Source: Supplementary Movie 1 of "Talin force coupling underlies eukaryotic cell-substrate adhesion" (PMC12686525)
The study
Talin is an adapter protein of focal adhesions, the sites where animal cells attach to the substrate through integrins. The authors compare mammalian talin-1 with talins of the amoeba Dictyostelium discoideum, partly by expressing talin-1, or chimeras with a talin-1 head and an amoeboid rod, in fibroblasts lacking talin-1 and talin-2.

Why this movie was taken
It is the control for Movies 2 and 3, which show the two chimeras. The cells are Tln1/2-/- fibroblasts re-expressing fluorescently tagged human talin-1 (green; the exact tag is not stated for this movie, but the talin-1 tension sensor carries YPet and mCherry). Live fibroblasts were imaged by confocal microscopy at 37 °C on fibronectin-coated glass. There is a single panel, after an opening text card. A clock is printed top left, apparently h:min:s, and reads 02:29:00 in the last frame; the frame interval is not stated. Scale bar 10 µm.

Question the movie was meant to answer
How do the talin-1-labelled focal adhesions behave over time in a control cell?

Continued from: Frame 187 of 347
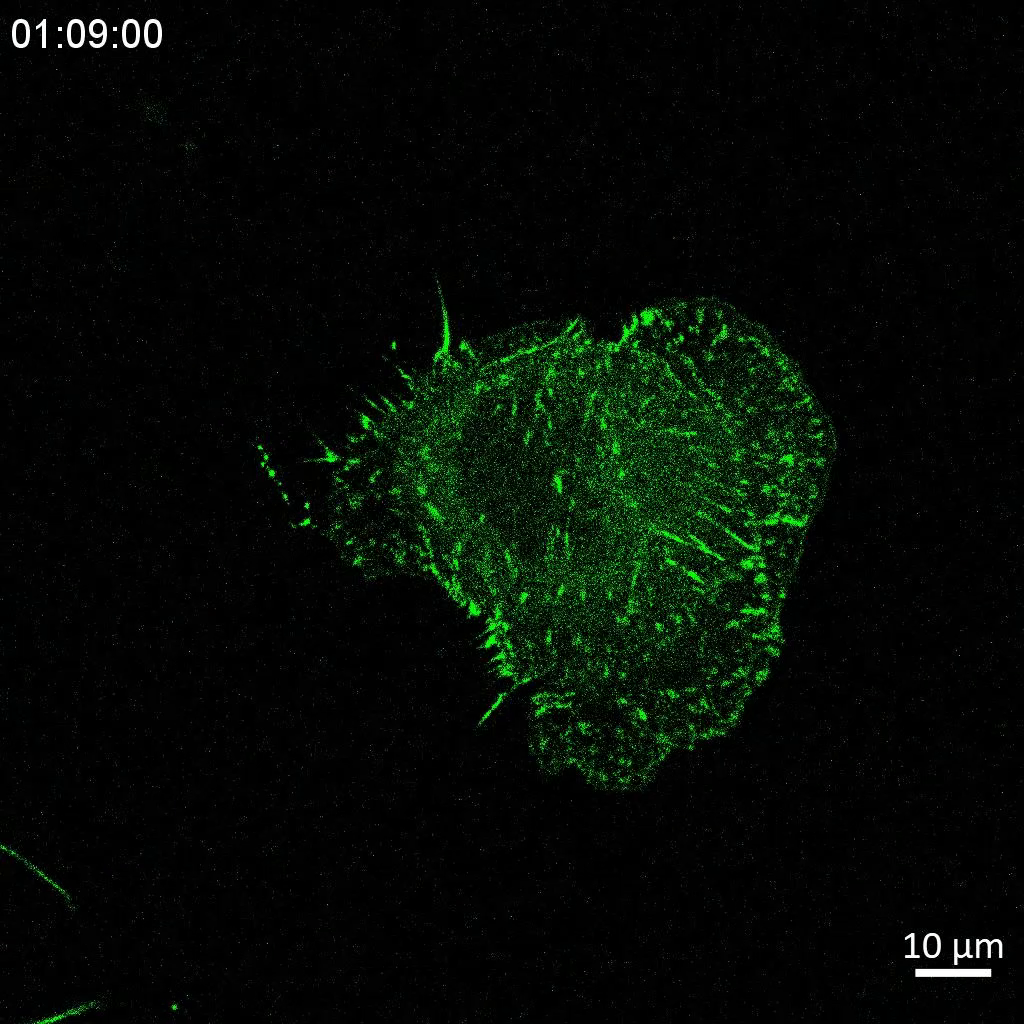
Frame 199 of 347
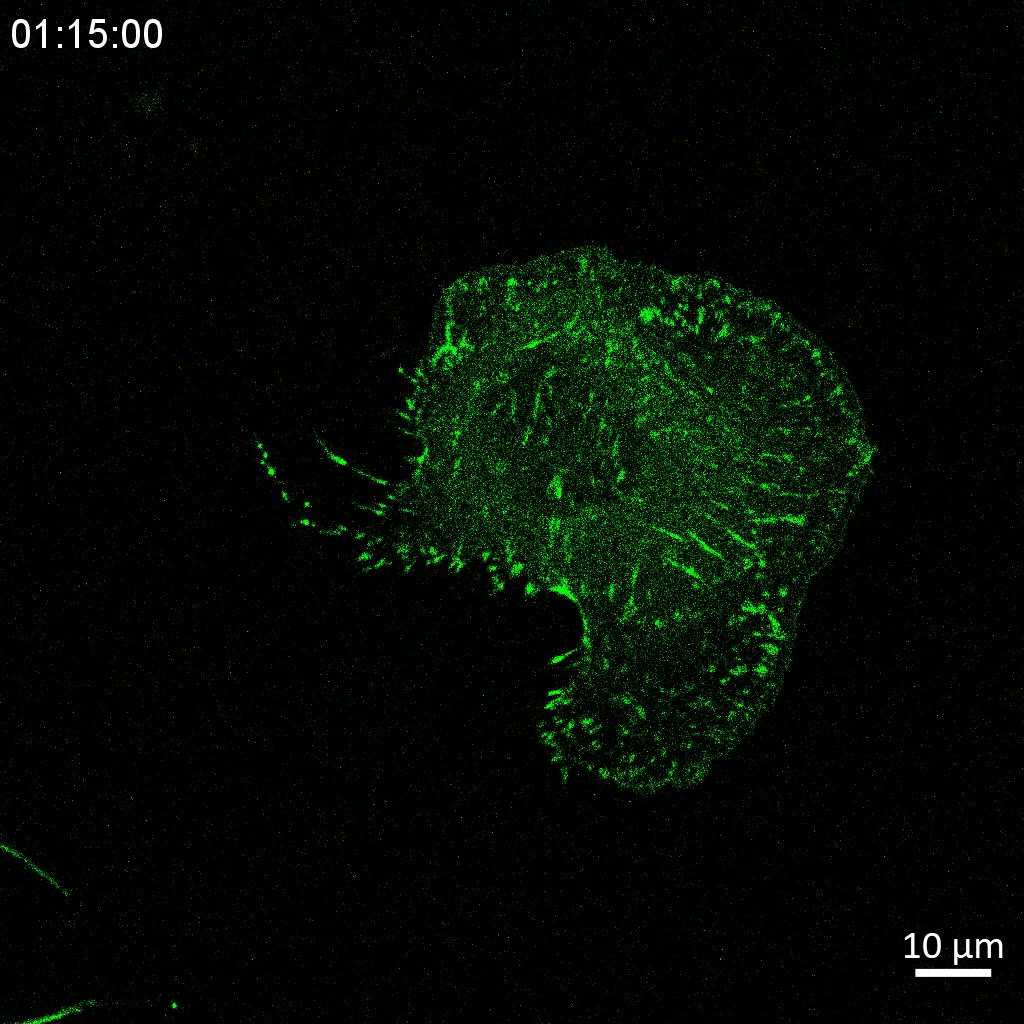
The fibroblast now forms one broad front across its upper and outer margins while withdrawing the opposite flank, its clearest front–rear polarity so far. The veil in the upper concavity expands about 9–10 µm, mostly by 73 minutes, and merges with the neighbouring lobe by 75, closing the notch. It engulfs the old external streak, so a former anchoring site becomes the side of new cytoplasm. Talin-1 spots appear within the new membrane, while the stranded inner line shortens and breaks up. Long plaques near the former corner persist further in, so disassembly is selective.

The margin above the lower lobe hollows by up to about 15 µm, fastest before 72 minutes, leaving a smooth concave edge lined with talin-1, probably a contractile arc held between anchored ends. The side flank then recedes about 8 µm, again leaving streaks outside. The lower lobe stays spread and plaque-rich, so it may be a second anchor delaying net movement.

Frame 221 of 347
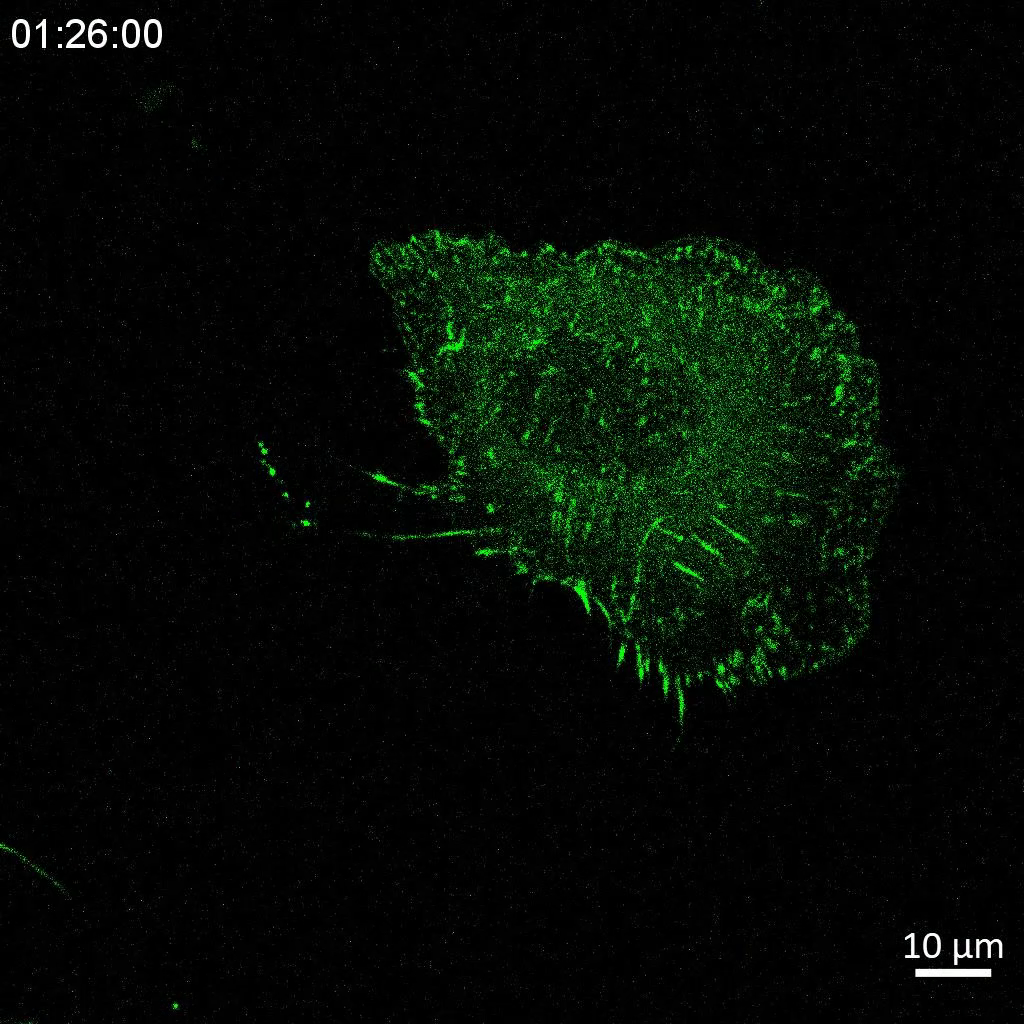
The fibroblast now releases its lower anchor and draws its rear in toward a broad front, the nearest it has come to directed migration. The lower lobe first narrows, its concave edge straightening by about 80 minutes. Then it collapses, withdrawing more than 10 µm, mostly after 82 minutes. Most of its small plaques disappear, while those left at the new rear become long, radial streaks, probably aligned by contraction as the edge slides in.

The side flank recedes by a similar distance, pulling out a straight, talin-1-positive streak, probably a retraction fibre. The outermost talin-1 dots do not move, so they are probably remnants still gripping fibronectin; the neighbouring streak shortens or slides inward.

Ahead, membrane expands up to about 9 µm on the outer margin and at a new upper corner, filling with small talin-1 spots. Several long inner plaques stay fixed as the cell reshapes around them, while others nearer the front fade. The lower lobe's release fits its suggested role as a second anchor, though net displacement is still modest.

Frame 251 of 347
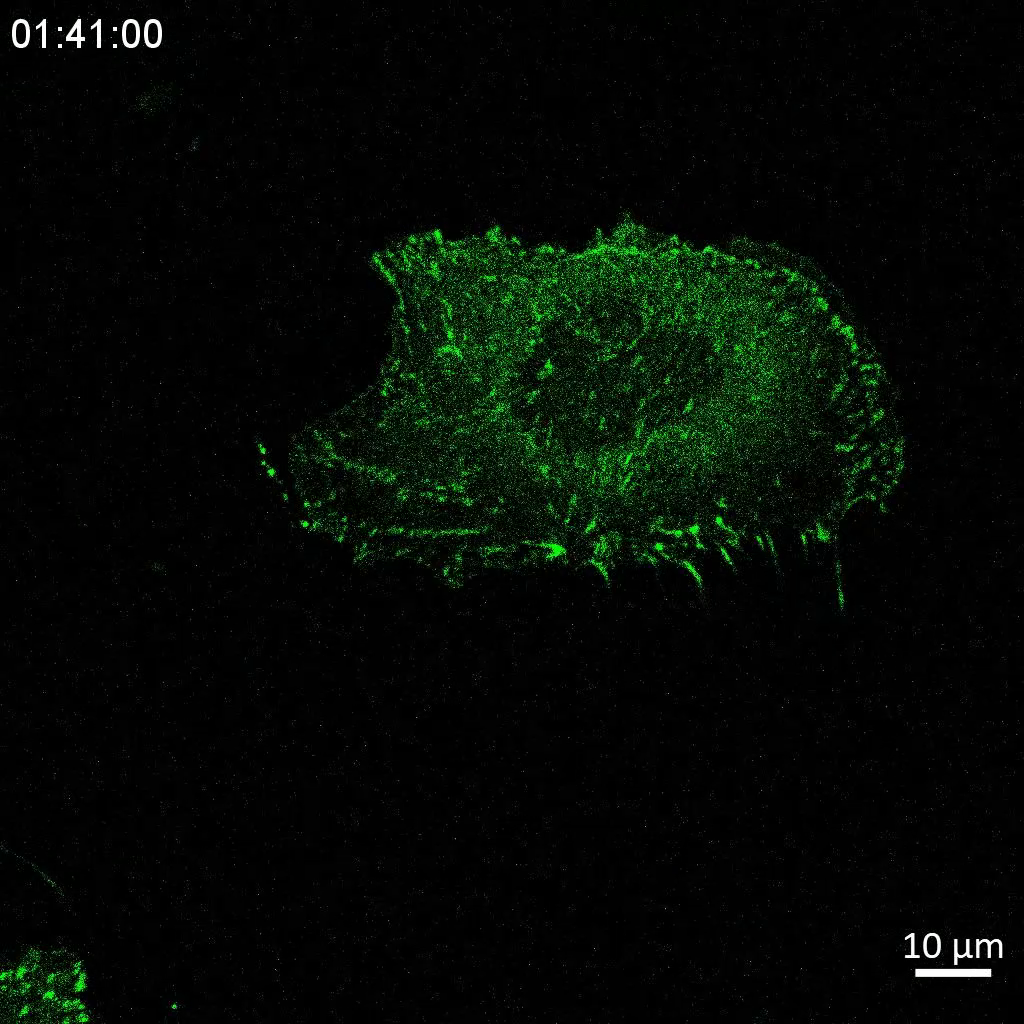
The fibroblast turns its former side flank back into a protrusion while the lower margin keeps retracting, so the front–rear axis seen last time does not hold. A lamellipodium-like lobe extends about 20 µm there over the whole interval, fastest between 92 and 96 minutes, and its edge reaches the stranded talin-1 dots. It engulfs the straight streak, which stays in place as smaller plaques appear around it. The retraction fibre probably kept membrane and adhesion at this site, giving actin-driven spreading a track.

The lower margin withdraws steadily by up to about 18 µm, the hollow spreading toward the outer corner. The edge catches up with the long inner plaques, which hold the membrane in scalloped arcs with streaks trailing outside, consistent with tension between anchors. Most streaks shorten or vanish by 101 minutes, leaving shorter plaques at the new rear.

The upper and outer margins barely advance, but their plaques form a clearer row with a thin veil beyond in places. The cell is elongating sideways, and its centre shifts about 8 µm, partly back toward its former rear. A neighbouring cell, also plaque-rich, enters the field.

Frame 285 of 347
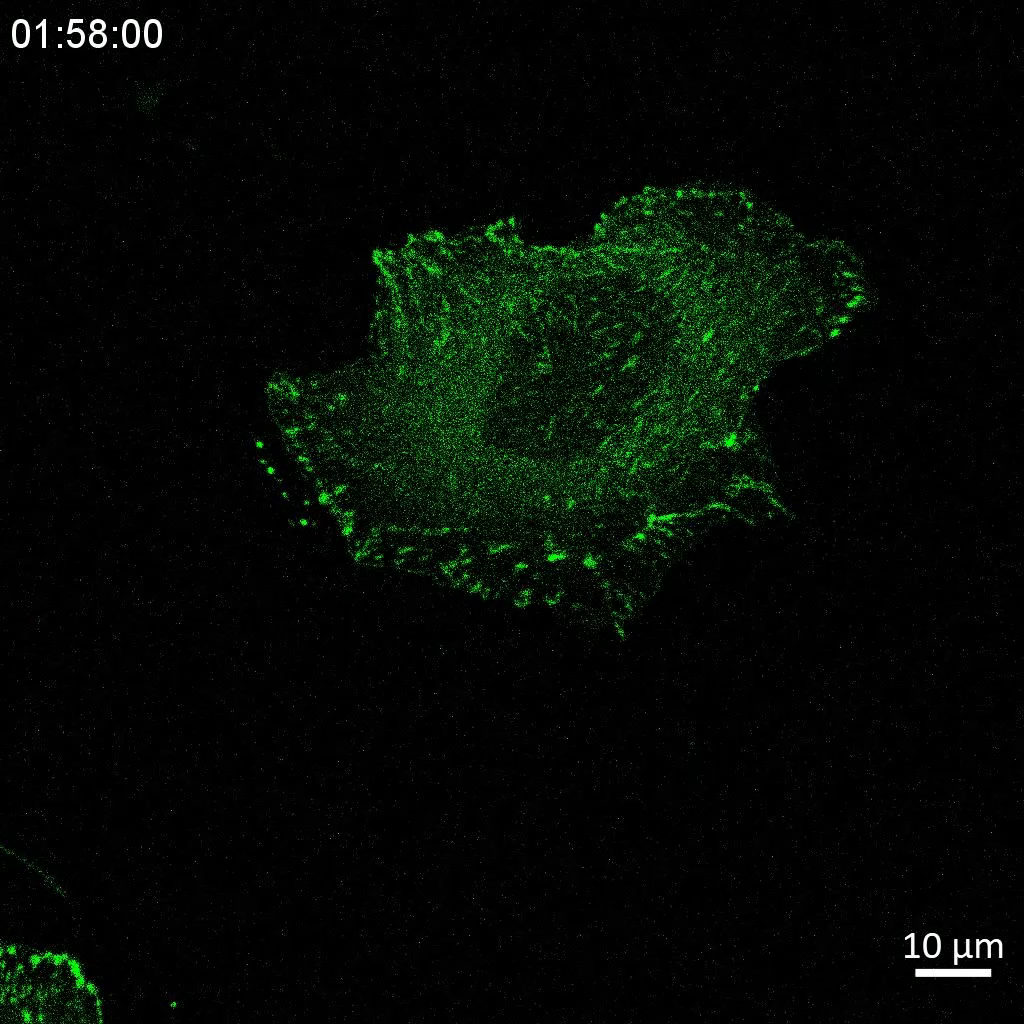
The fibroblast pulls in its outer flank, part of the former broad front, while protruding on both sides of it. The flank withdraws by up to about 17–20 µm, fastest between 107 and 110 minutes. A talin-1 streak along its edge moves inward and tilts as the margin hollows, then holds position and shrinks to a spot by 118 minutes. That suggests an adhesion sliding under contraction before it disassembles, though local turnover could look similar. The long external streak swings toward the hollow and shortens, its tip moving inward by more than 10 µm. Its far end has therefore let go of the substrate, and the fibre is probably being reeled in rather than dissolved on the spot. A short remnant survives at 118 minutes beside a faint veil that has begun to refill the hollow.

The upper lobe advances about 8 µm, mostly by 109 minutes, then stalls as talin-1 spots build along its rim; the old edge persists behind it as an inner line. The lower margin, which had been retracting, extends a lobe of similar reach that fills with short plaques. The side lobe broadens but does not cross the stranded dots, which remain fixed outside. Adhesion turnover continues, but the cell's polarity has shifted again.

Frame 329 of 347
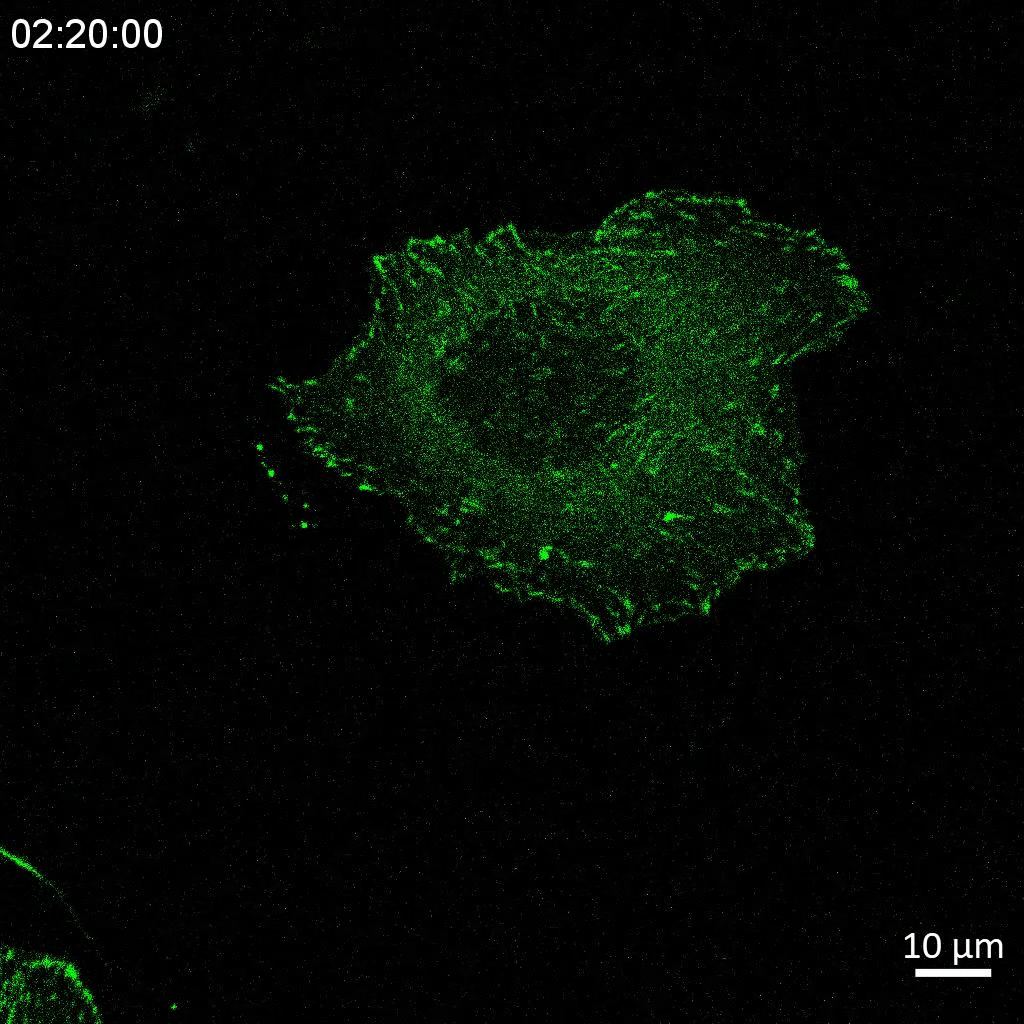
The fibroblast refills the outer flank it had just pulled in while withdrawing the lower side opposite, so its polarity reverses locally again. The faint veil below the hollow expands first, mostly by 2:05. The hollow itself then fills more gradually, leaving an almost straight edge below a remaining notch. New membrane gains talin-1 spots and short plaques, and the former retracted edge stays as an interior line that dissolves, except for one bright plaque that persists and shortens.

Below the side lobe, the margin withdraws by about 6–8 µm, fastest between 2:05 and 2:09 at its lower end. Its plaques thin out or reform along the new edge, and the lobe narrows to a pointed corner. The stranded dots remain outside, now more than 20 minutes after this lobe stalled behind them.

The talin-poor zone, probably the nucleus, rounds up and shifts about 5 µm toward the side lobe. Plaques beneath it largely fade while peripheral ones stay sharp, favouring real disassembly over defocus. The upper lobe remains stalled behind its talin-1 rim.

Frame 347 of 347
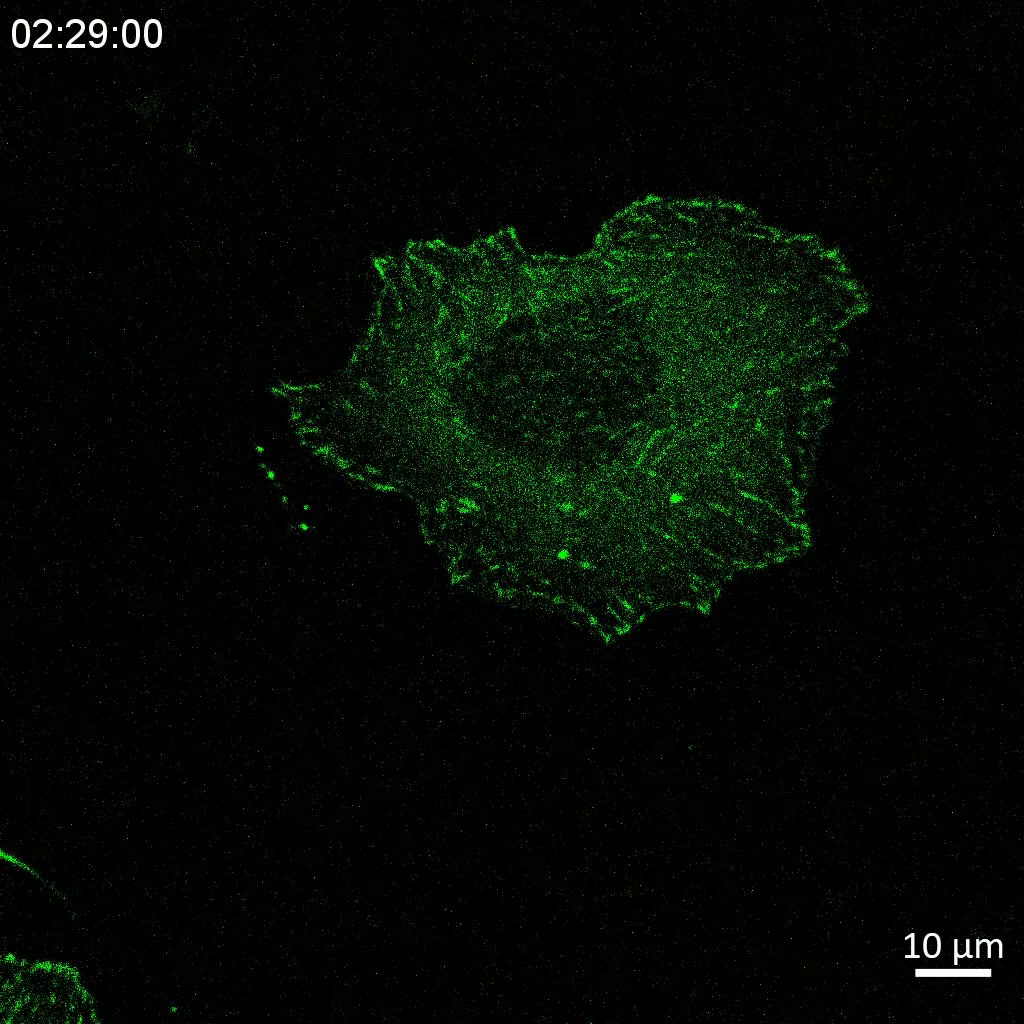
The fibroblast completes its outer flank: it fills the notch left beneath the upper corner, then anchors the new membrane. The sheet advances about 6 µm, mostly by 2:24, starting with little talin-1. By 2:29 its rim carries spots and short plaques, while part of the former edge remains as an inner line, again fitting protrusion first and adhesion second.

Elsewhere turnover is quieter. The upper concavity deepens by about 2 µm, and the inner line behind the stalled upper lobe largely fades. Two bright interior plaques become compact and shift about 2 µm while the stranded external dots stay fixed, so this is not stage drift; they may be sliding adhesions or talin-rich aggregates. The talin-poor zone moves only 1–2 µm back toward the refilled flank.

The movie therefore supports repeated assembly and disassembly with talin-1 as the only talin, coordinated with local protrusion and retraction. It ends without sustained polarity: the cell's centre lies about 16 µm, a quarter of a cell width, from where it began. One cell cannot show how typical that is.

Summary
Talin-1, the cell's only talin, links integrins on fibronectin to actin, so adhesions must form where membrane advances and release where it withdraws. At 1 minute the fibroblast was already spread, with adhesions around its whole perimeter. Until 45 minutes it mostly remodelled in place: one lobe advanced about 6 µm, the deepest central plaques faded by about half, and the rim became discrete plaques. At 46–52 minutes one flank retracted about 12 µm, leaving talin-1 streaks outside, and the opposite corner then protruded about 8 µm. A broad front formed by about 75 minutes and the lower anchor collapsed, mostly after 82, but the former rear protruded about 20 µm, fastest at 92–96. The outer flank then withdrew by 112 minutes and had refilled by 2:29. New membrane repeatedly began talin-1-poor and gained spots, then short plaques, within minutes, probably as actin-driven protrusion engaged fibronectin. Polarity kept shifting, so the cell's centre ended only about 16 µm from its start. Neither actin nor force was measured.

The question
Largely answered for this cell. Talin-1 adhesions are dynamic: they form behind advancing edges, some elongate, and others vanish, slide or stay behind during retraction. Assembly appears at frames 139–161 and 173–199, in the new sheets and lobes. Disassembly appears at frames 51–139 (central plaques and inner arc) and 153–161 (spur collapse within about a minute); frames 199–251 and 251–285 show further retraction with adhesion loss. On average about half of the plaque area was still occupied by plaque 20 minutes later and about a quarter after an hour. In Movies 2 and 3 the same measure gave about 76% and 61% at 20 minutes for the TalA and TalB chimeras, and 61% and 39% at an hour, against a chance level of roughly 10–20%. That fits the authors' "coordinated" turnover in the control and slower release in the chimeras, most clearly for TalA. It is one cell per construct, the chimera cells also moved their outlines less, and the measure gives plaque sites, not lifetimes of single adhesions. Sliding cannot always be separated from turnover.

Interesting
1. Talin-1 dots left outside the cell formed from streaks stranded by the first retraction and stayed within about 1 µm from 56 minutes to 2:29, outlasting many adhesions inside. They may be membrane-enclosed remnants cut off from the disassembly machinery, perhaps related to migrasomes, which form on retraction fibres and are held to the matrix by integrins (PMC5674152). Persistence is certain, the cause is not. A membrane dye or tetraspanin-4, integrin co-labelling and FRAP would test this; detached remnants should not recover.

2. The first flank retraction began about three minutes before the opposite corner protruded, and the same margins later reversed. Contraction may redistribute membrane tension or Rac/Rho activity; in Dictyostelium exposed to a repellent, myosin-driven rear retraction does start polarisation (PMC5863766). Here a flickering veil at the lower margin came even earlier, so retraction was not the first edge movement. Reversal is clear, causation is a guess. Edge-velocity correlations across many cells, Rac/Rho sensors and local myosin inhibition would test it.

3. Neighbouring adhesions had different fates: at 54–55 minutes the spur's plaques vanished while nearby streaks persisted, and a long streak outside the outer flank was later reeled in rather than left behind. Local tension, adhesion age or integrin–talin turnover could decide release. I am confident in the difference only. The talin-1 tension sensor, with paxillin co-labelling, could show whether load before retraction predicts fate.

